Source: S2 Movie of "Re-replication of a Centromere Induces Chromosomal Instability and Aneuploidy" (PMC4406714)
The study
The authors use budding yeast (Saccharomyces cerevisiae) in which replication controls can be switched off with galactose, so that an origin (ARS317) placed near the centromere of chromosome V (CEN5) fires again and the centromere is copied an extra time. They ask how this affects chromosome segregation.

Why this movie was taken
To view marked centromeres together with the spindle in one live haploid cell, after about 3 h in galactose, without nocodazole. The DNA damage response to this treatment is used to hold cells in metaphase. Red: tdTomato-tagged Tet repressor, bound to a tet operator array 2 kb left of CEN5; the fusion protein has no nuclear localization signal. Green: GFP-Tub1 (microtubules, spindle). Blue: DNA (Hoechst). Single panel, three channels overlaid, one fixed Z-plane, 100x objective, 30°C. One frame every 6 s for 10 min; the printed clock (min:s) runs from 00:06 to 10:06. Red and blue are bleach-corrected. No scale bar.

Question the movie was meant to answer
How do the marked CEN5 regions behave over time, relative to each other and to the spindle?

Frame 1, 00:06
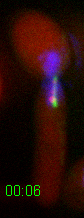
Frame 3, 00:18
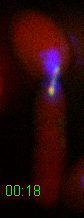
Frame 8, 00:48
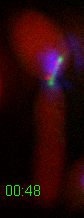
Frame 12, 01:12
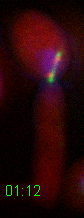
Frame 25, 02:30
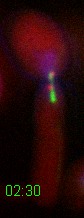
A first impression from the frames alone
A third CEN5 signal changes partner along the spindle without settling in either half. Frames: three TetR foci are resolved in separate episodes (00:06-00:48, 02:42-03:18, 05:00-05:18, 08:36-09:12). The third merges with the bright bud-side focus around 03:48-04:18, stands between the groups at 04:24 and adjoins the mother-side focus by 04:30. Earlier, the mother-side focus brightened when the middle one was lost at 00:54, which suggests real joining and not simple loss from focus. Established: one pair of sister centromeres gives at most two compact foci. Inference: a re-replicated CEN5 copy may lack stable attachment, be attached to both poles, or be tethered by unfinished replication forks to whichever copy is under less tension. Projection of a stretched array remains possible, and the bright focus may hide a fourth copy.

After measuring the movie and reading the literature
An extra centromere signal shifts along the spindle
In one yeast cell with an over-copied centromere, a third centromere signal lay between the two main ones and shifted between mid-spindle and the mother-side signal, without clearly ever joining the brighter bud-side one.

Limits first: this is one cell in one Z plane; the other movie is the same cell. No 3D, kinetochore marker or control time-lapse exists, so cause and attachment are untested.

When a yeast centromere is copied an extra time, one chromatid can carry two kinetochores, and how the extra copy behaves on the spindle matters for missegregation and breakage. The first reader saw a third CEN5 signal that changes partner.

The third signal is real. It is visible in several long runs, and 28 of 101 frames show a brightness dip on both sides of it. Two round synthetic spots never produced it (0/25), but a stretched mother-side spot always did (25/25), at positions close to that spot. Mid-spindle frames are therefore the strong ones; frames with the third beside the mother-side focus are ambiguous.

It moves. From mid-way between the outer foci (0.57, frames 1-8) it shifts beside the mother-side focus (0.23, frames 9-13), returns to 0.53, and later sits at 0.31, 0.19 and 0.35. The first shift took one 6 s interval. The mother-side focus brightened and total signal held, which favours joining, but this is one event, and total signal had halved over the preceding frames as focus or tilt changed.

The claimed merger with the bud-side focus is not confirmed. At 03:48-04:18 the outer foci were closer (about 12 px against 18), and fits still separated the third, in the mother half of the spindle, though four of those frames are blended. In strict frames the third lies nearer the bud-side focus in 6 of 26, all in frames 1-8. A copy linked more to the mother side, with one early excursion past mid-way, fits better than free exchange.

The bud-side focus holds about half the signal. Four copies with two unresolved, or two arrays with one stretched apart, would both give this; the share also shifts with focus, so copy number stays open. Cells without the extra origin never showed three spots (0 of 211), which supports re-replication as the source.

The paper reports most of this. Fig. 5C is this cell with three spots arrowed, and the text describes spindle-dependent movement and infers bipolar attachment; Methods discuss unequal brightness. It does not track the third spot or describe joining. Breathing, dicentric behaviour and re-orientation supply ordinary ingredients. What remains is a modest single-cell detail.

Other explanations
1. One stretched or split mother-side array, two arrays in all (about 20%). For: middle plus mother flux is about equal to bud-side flux (1.19); third-to-mother distance does not follow spacing; a stretched focus mimics a third (25/25). Against: two-sided dips, separation up to 11.8 px, 0/211 control cells with three spots, although re-replication itself could cause stretching.
2. Four arrays, two unresolved at the bud side (about 40%; a sub-case of the best explanation). For: flux near 1:1:2; a side-to-side split of the bud-side focus is fitted in 8 of the 9 frames 11-19 except where not listed (frames 11, 12, 14, 16-19: 7 of 9). Against: single plane, focus-dependent share, motion during exposure, and a fourth Gaussian also fits non-Gaussian spots. The paper names overlap, Z sectioning and lagging repressor binding as causes of unequal spots, and judged only 2-3% of spots likely unresolved doubles.
3. Loss of focus, not joining, at frame 8 to 9 (about 25%). For: focus or tilt changed in frames 1-7. Against: total kept and mother-side focus brighter in frame 9 while the green pole ratio fell slightly (2.60 to 2.10). Fading in frames 57-77 may well be defocus.
4. Detached or pole-switching copy (about 15%). The 6 s shift would fit; no marker tests it.
5. Saturation, or repeated frames: rejected.

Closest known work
Nearest: PMC4406714 (source, opened): same cell, same three spots, dynamic separation, inferred bipolar attachment. Left as new: only the measured path of the third spot in this one cell, its one apparent joining with the mother-side focus, and the roughly 1:1:2 brightness.
PMC8009378 (opened, passages): dicentric chromosomes, two centromeres on one chromatid going to the same or opposite poles; analogous geometry, studied through repair products.
PMC4125069 (opened, passages): normal sister centromeres 'breathe', their separation falling below resolution; explains merging and splitting of two spots, not a third.
PMC2954359 (opened, passages): live capture and transport of one reactivated yeast centromere, and re-orientation by Ipl1/Mps1; normal copy number.
PMC3271067 (opened, passages): one centromere spot at a spindle end under syntelic attachment, in fixed cells.

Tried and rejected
First spindle-pole segmentation failed in frames 21-36 and some of 91-101; replaced by an axis profile. Unfiltered three-spot list contained bad fits (28, 47, 48, 93 and others), removed for a check. Saturation or repeated frames: none. S1 Movie as a replicate: rejected, same cell. Full merger with the bud-side focus: not supported. Copy number from flux: not provable in one plane, and the share depends on focus. Searches aimed at pericentromere stretching and dicentric-plasmid imaging did not return the papers sought, so the novelty statement is limited to this search.

